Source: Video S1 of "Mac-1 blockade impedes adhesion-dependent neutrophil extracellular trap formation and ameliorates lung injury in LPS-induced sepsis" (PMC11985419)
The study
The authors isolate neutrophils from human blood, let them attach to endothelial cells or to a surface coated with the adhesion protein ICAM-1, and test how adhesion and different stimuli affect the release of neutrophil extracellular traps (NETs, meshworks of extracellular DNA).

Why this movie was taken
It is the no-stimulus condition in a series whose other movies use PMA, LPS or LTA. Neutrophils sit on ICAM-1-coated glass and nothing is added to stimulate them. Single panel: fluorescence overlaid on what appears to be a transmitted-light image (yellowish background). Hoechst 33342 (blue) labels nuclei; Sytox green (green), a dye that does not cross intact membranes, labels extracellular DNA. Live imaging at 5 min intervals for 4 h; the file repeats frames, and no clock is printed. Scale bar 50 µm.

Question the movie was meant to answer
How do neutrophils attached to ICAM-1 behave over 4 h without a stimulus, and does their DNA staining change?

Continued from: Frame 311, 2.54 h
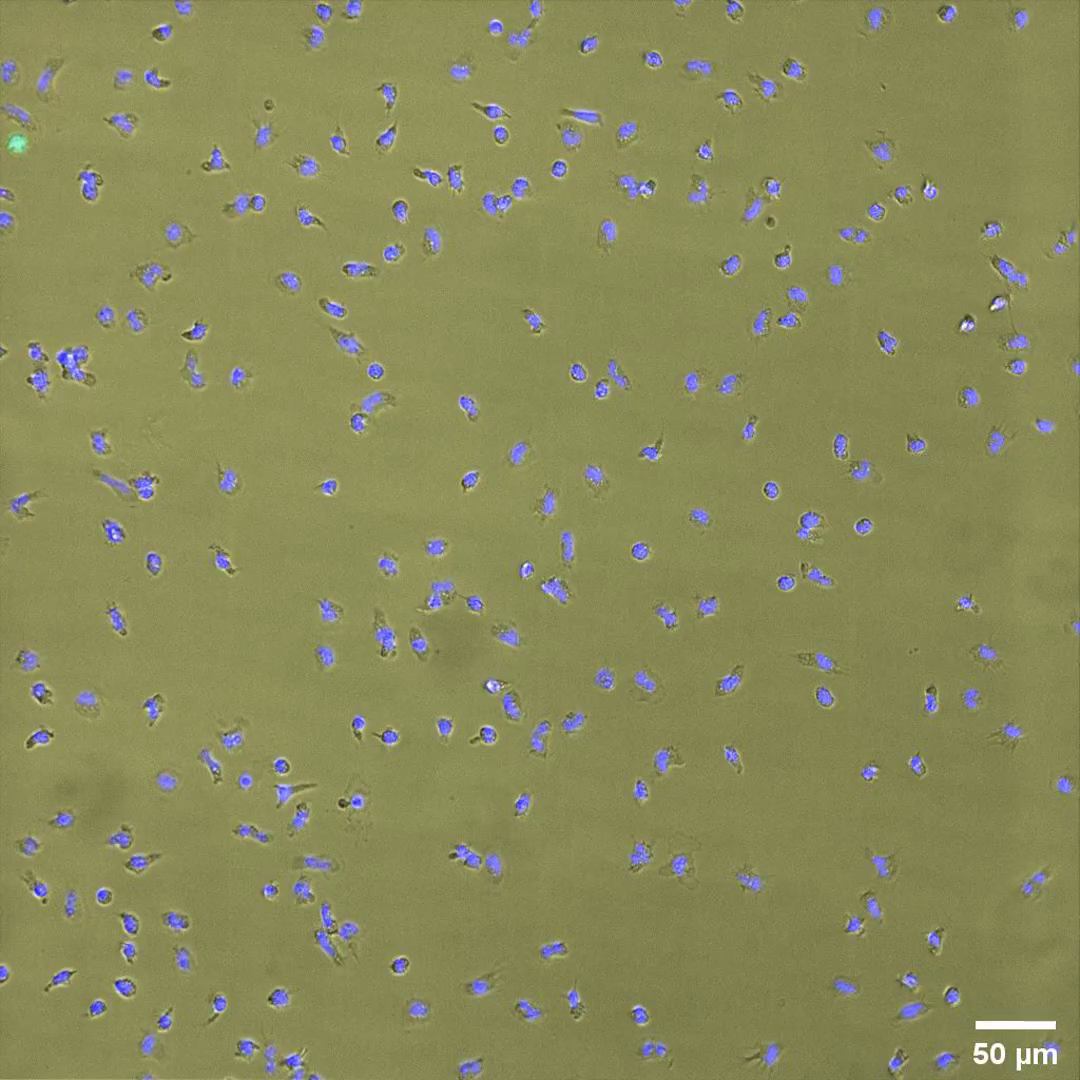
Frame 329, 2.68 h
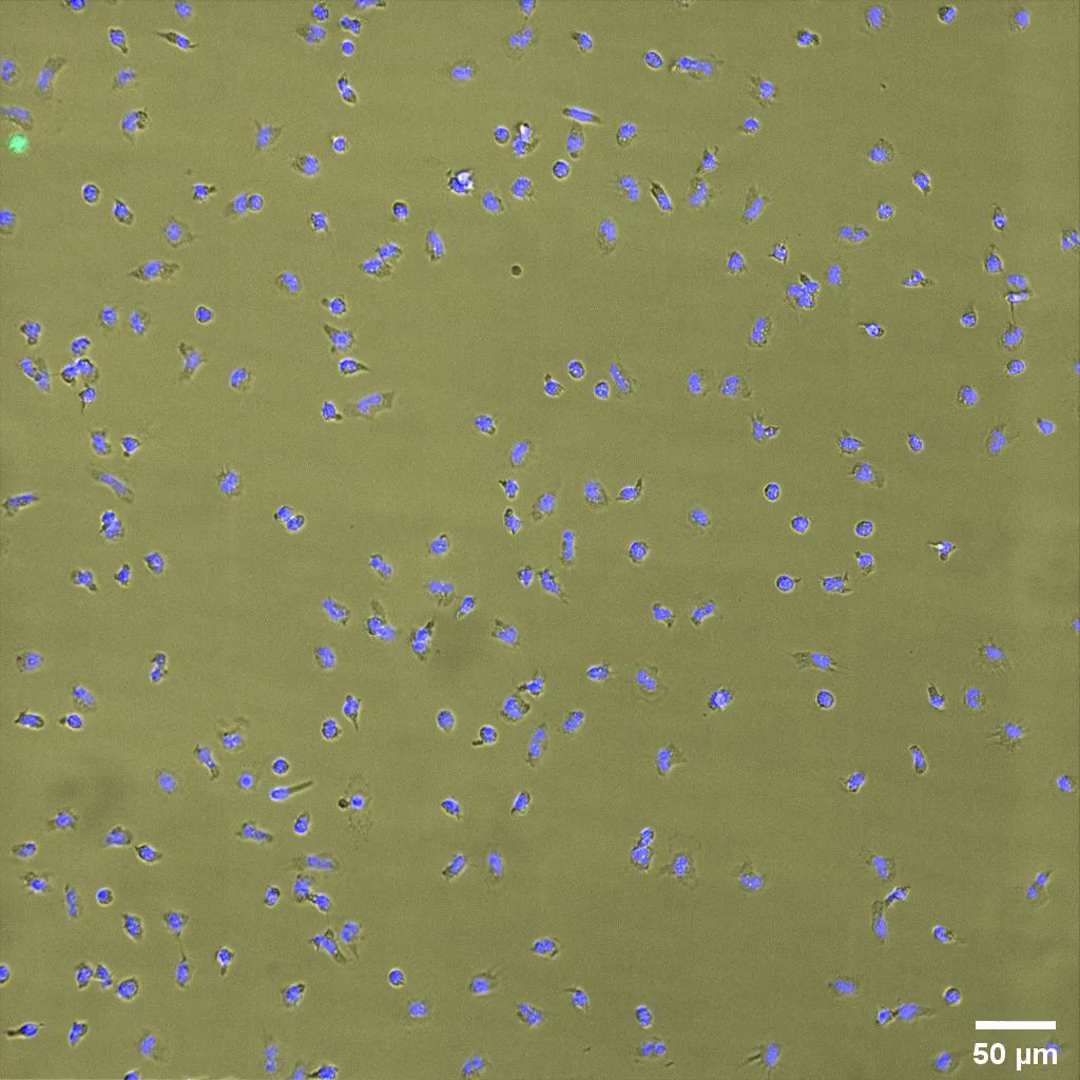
Crawling neutrophils reorganise their rears and leave neighbours within about 5 min, while membrane failure stays confined to one cell. Below and left of centre, a triangular neutrophil with a splayed rear became a compact body trailing one straight tail, with little net advance. Its competing ICAM-1 attachments probably resolved into a single axis through local adhesion release and rear contraction. Near the centre, a crawler joined to a flattened neighbour by a fine strand separated. Above and to the left, another moved off a spread cell, which stayed extended with an elongated nucleus, so recoil after contact is not a rule. The tight group at the left also loosened, again showing that grouping is reversible.

Both broad veils persist around compact nuclei without Sytox, fitting spread cytoplasm rather than DNA. The Sytox-positive neutrophil stays put and its DNA remains about nuclear in size, further favouring lysis with retained chromatin over NET expulsion. Glints vanished from earlier cells and appeared in other compact groups, as refraction would.

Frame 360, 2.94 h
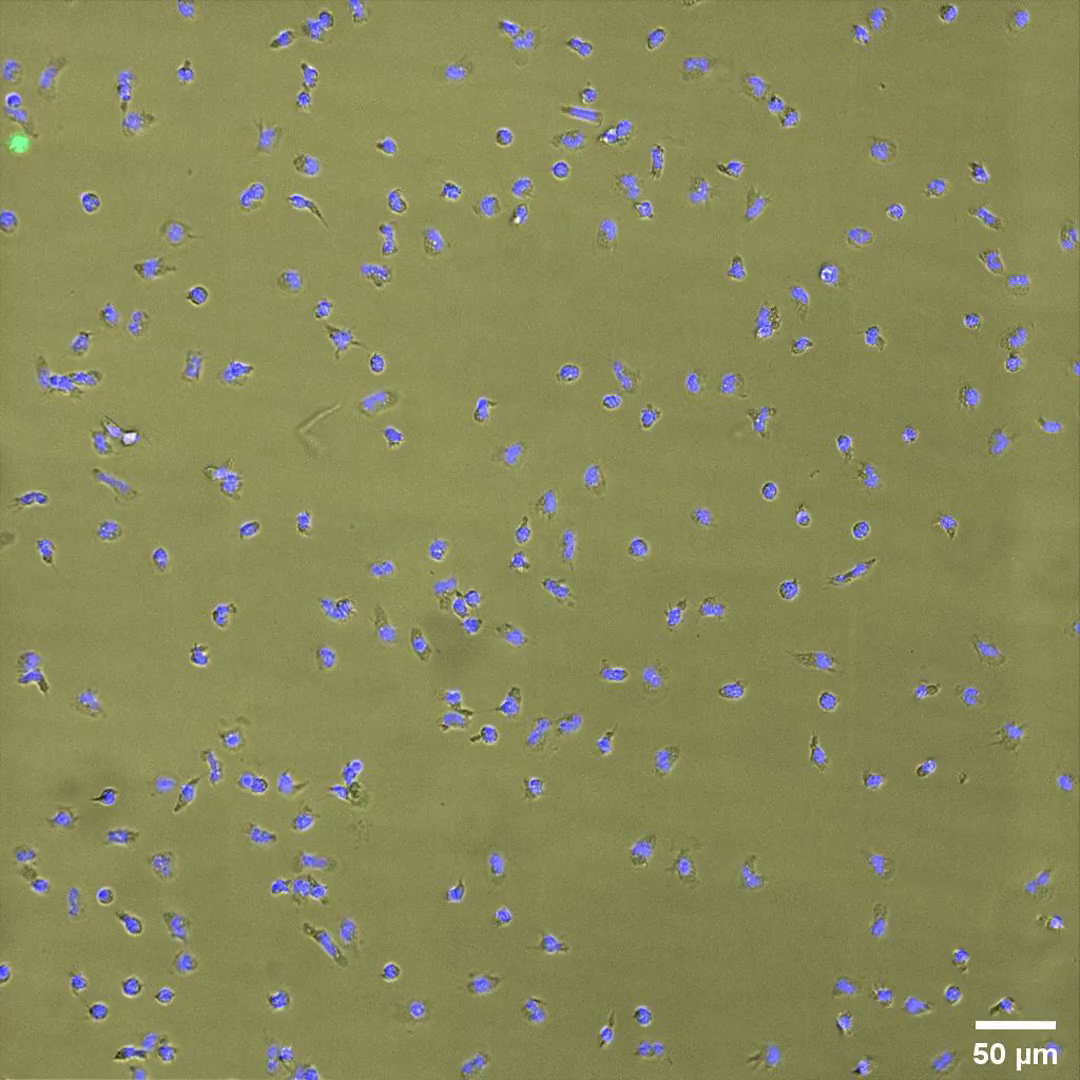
Crawling neutrophils are now dislodging a spread neighbour from ICAM-1. At the first veil site, crawlers reached the neutrophil with the condensed nucleus; about 5 min later its round, bright Hoechst body lay roughly 20 µm away, pressed against a crawler. A granular patch of the veil stays behind without a nucleus. The condensed cell had not moved by itself for over two hours, so it was probably pulled off its attachments; other work shows that neutrophils can take up dying neutrophils (PMC10787834), but uptake cannot be judged here.

The second veiled cell, lower and right of centre, now has a narrower margin around its contained nucleus, as expected of retracting cytoplasm rather than DNA. In the lower left, another stationary neutrophil's nucleus has gone from lobed to compact and round.

Nearby, the straight-tailed neutrophil shortened into a wedge with almost no advance, so its rear was drawn toward an anchored body. Below centre, a broad cell briefly showed fine fibres fanning from one edge before three crawlers gathered there.

The single Sytox-positive neutrophil is about 11–12 µm wide despite intact neighbours crowding it, so contact has not spread membrane failure. A faint filament near a spread cell at left carries neither Hoechst nor Sytox signal, which argues against a NET strand.

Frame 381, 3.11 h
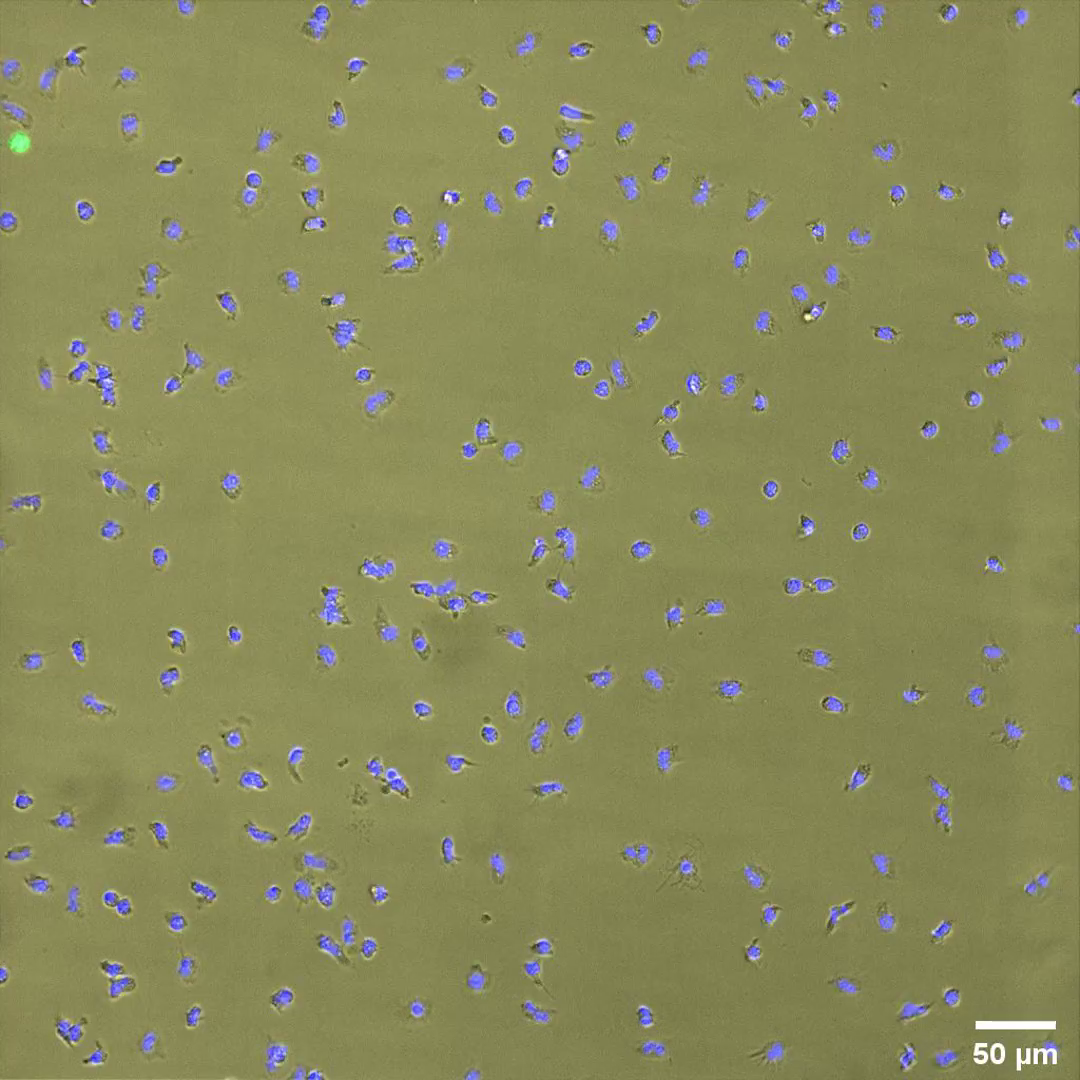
Crawlers carry off a condensed neutrophil faster than all its attachments to ICAM-1 release, so anucleate material stays behind. At the first veil site, the grouped cells shifted within about 5 min and moved off together, taking the unstained body along and leaving no nucleus on two granular patches. The resident's round, condensed nucleus is recognisable within the group, so it was transported; whether a crawler has engulfed it cannot be told. The patches are probably membrane and cytoplasm torn from its veil. The second veiled cell has drawn in around a small, round nucleus, leaving branched fibres radiating over roughly 30 µm, as retraction fibres would. Neither the patches nor the fibres carry Sytox or Hoechst signal, which argues against NET strands.

In the lower left, a fine strand links two neutrophils throughout, thinning as they move apart, so this tether survives stretching.

The single Sytox-positive cell widens slightly, from about 11.5 to 12.5 µm, while its intact neighbours rearrange. Its signal saturates the display, so part of this widening may be brightness rather than swelling. Pale glints again changed cells, so adhesion for just over 3 h has produced no detectable NET cloud.

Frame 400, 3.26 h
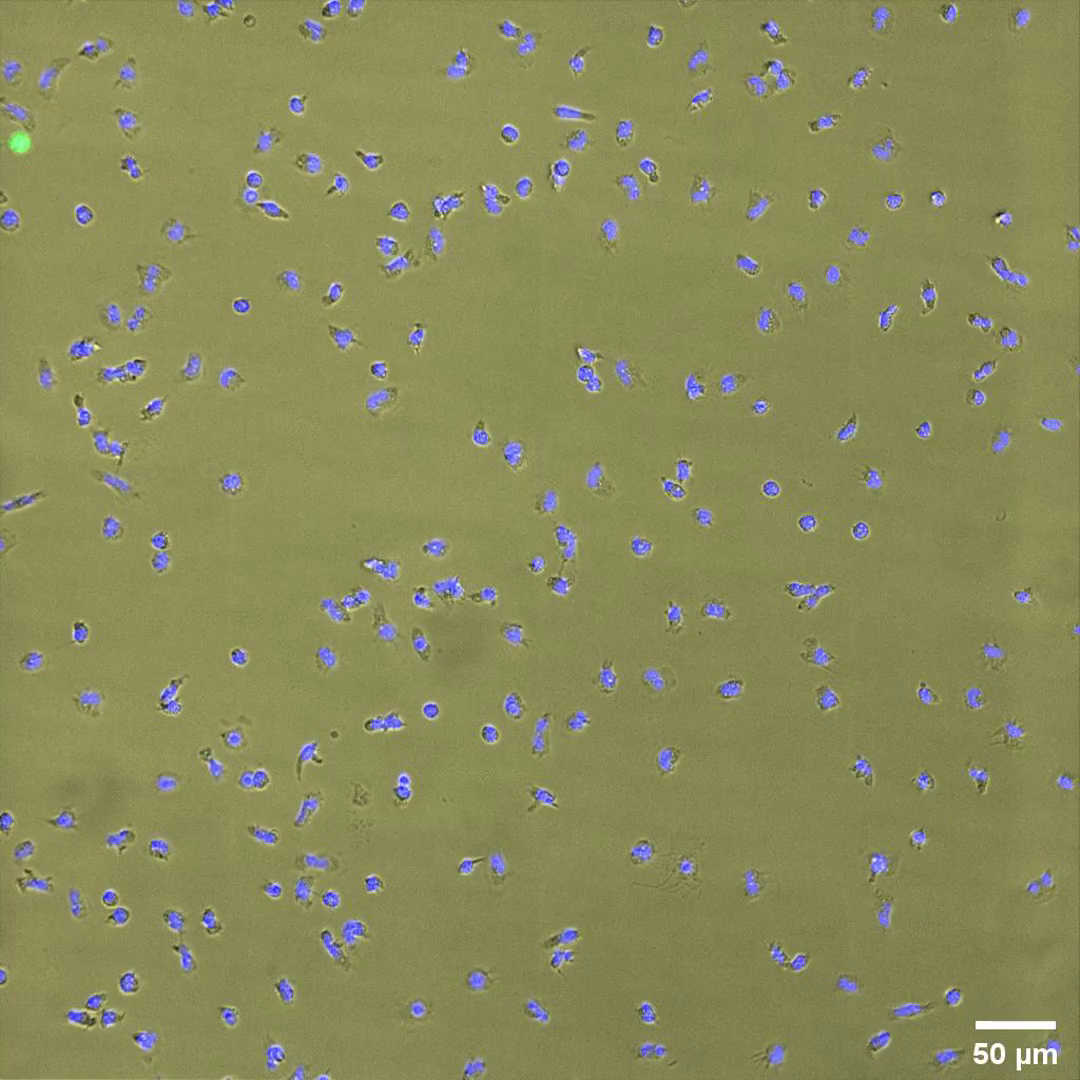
Material left behind by neutrophils on ICAM-1 outlasts the cells' own movement. At the first veil site both granular patches remain without a nucleus. The compact, rounded pair now nearby is probably one crawler and the condensed neutrophil it carries: one of its two nuclei is the small, round, smooth Hoechst body. Below and right of centre, the retracted cell keeps its small, round, contained nucleus and fan of branched fibres, now beside a rounder neighbour. Slow release of integrin bonds probably holds both the patches and the fibres in place, and neither carries Sytox or Hoechst signal.

Elsewhere, crawlers keep changing partners. One joins two rounded cells above centre and another joins a pair to the right, while the cluster below centre opens. A curved, tailed crawler in the lower left lengthens, so polarised migration continues at nearly 3.3 h.

The lone Sytox-positive cell is unchanged. At roughly 13 µm, its DNA looks somewhat wider than many intact nuclei; modest swelling is possible, but the saturated display makes a bright body look wider too. Without an expanding cloud, lysis with retained chromatin still fits best. Several glints have vanished; no other cell shows clear Sytox entry.

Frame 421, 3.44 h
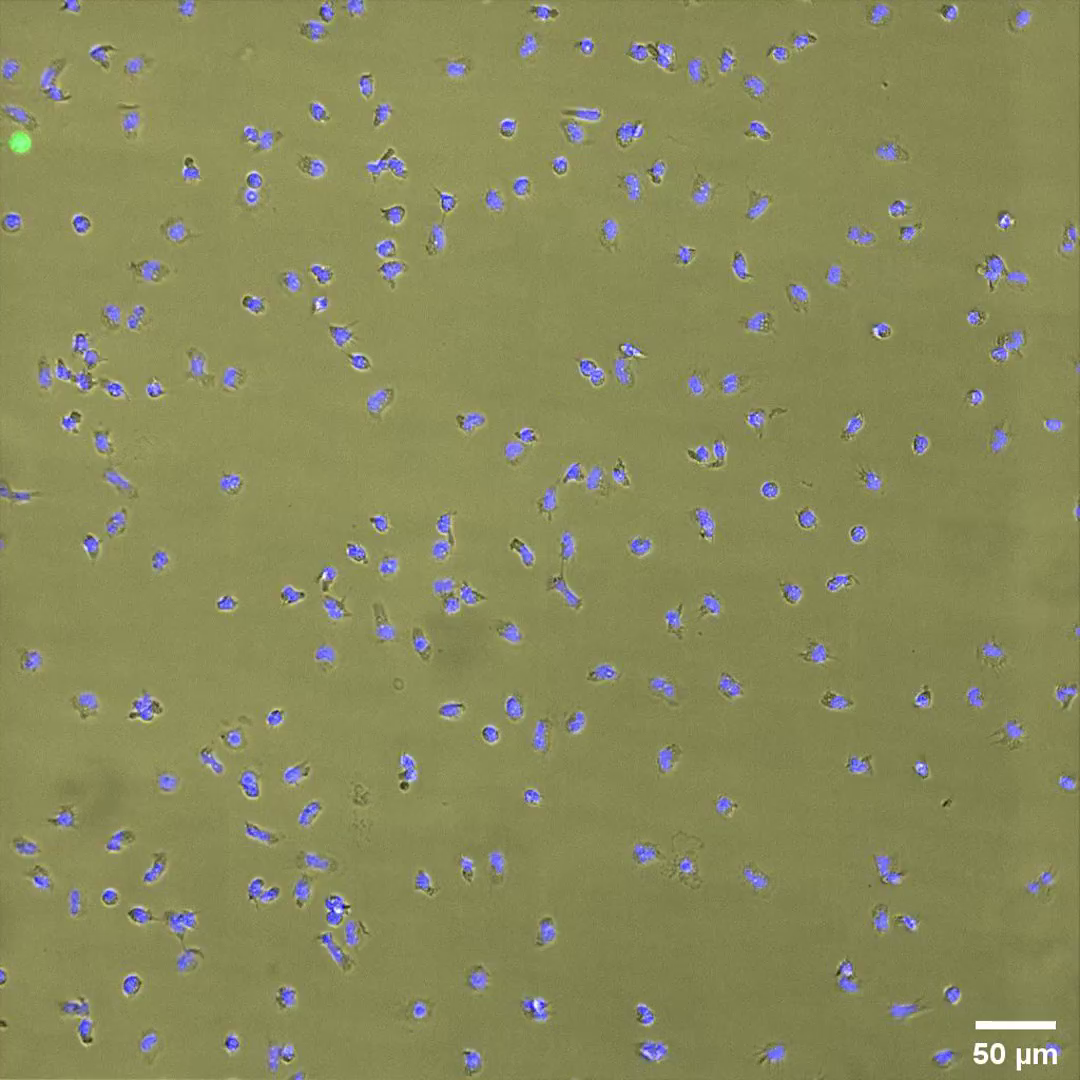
Adhesion is still being remodelled on both spread and crawling neutrophils. Below and right of centre, the cell that had drawn in to a fan of branched fibres now has a thin, scalloped margin around its small, round, contained nucleus, particularly on one side. The cell has probably pushed new membrane outward, perhaps using the remaining fibres as anchors, so a compact nucleus does not mean that its cortex is inactive. The margin carries neither Sytox nor Hoechst signal, unlike a DNA cloud.

Just below centre, a fine strand of about 15–20 µm keeps two neutrophils connected for at least 10 min while the lower one stretches sideways, and the tether in the lower left also holds. Some bonds between cells thus withstand pulling. The crowded group nearby tightened within about 5 min, then opened again. New tight groups have formed in the lower left and left, leaving chance collision and local attraction both possible.

The anucleate patches persist, and the condensed neutrophil from that site still travels with a crawler and the unstained body. The single Sytox-positive neutrophil neither spreads nor moves, its DNA still about 13 µm wide. Pale glints again come and go, with no detectable NET cloud at 3.4 h.

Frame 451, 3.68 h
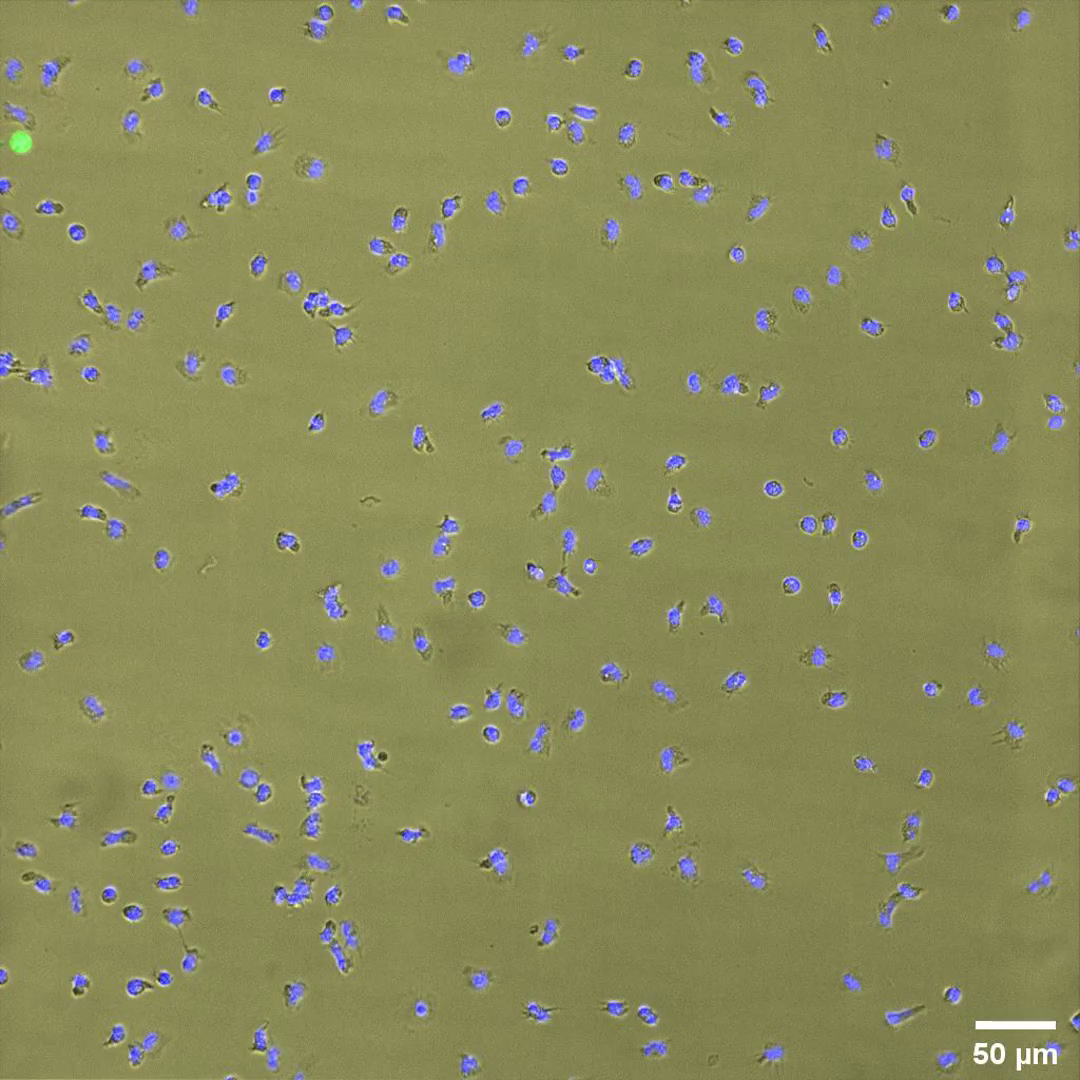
A second neutrophil's chromatin is now expanding while its membrane still excludes Sytox. In the lower left, the stationary cell whose nucleus had been a dense round body since about 0.8 h loses that dense core within about 5 min; its Hoechst signal becomes paler, even and about 11 µm wide, against 7.5 µm an hour earlier. In NET formation, chromatin swells inside the intact cell before rupture (PMC6138659); water entering a dying cell could also swell it. A crawler presses against it throughout, without evident harm to itself.

Other neutrophils still break contacts and re-form them within minutes. The tight foursome in the lower left dispersed within about 5 min, while several crawlers have since lined up in a new chain nearby. Near the bottom, a compact, glinting body lost its glint, stretched, and probably resolved into a spiky cell and a departing crawler, which supports refraction from overlap.

Beside the first veil site, a crawler moved about 20–25 µm with the unstained body and the condensed neutrophil's round nucleus still attached. The anucleate patches persist. The cell with the scalloped margin has mostly pulled it in again.

The first Sytox-positive cell remains about 13 µm wide without a cloud.

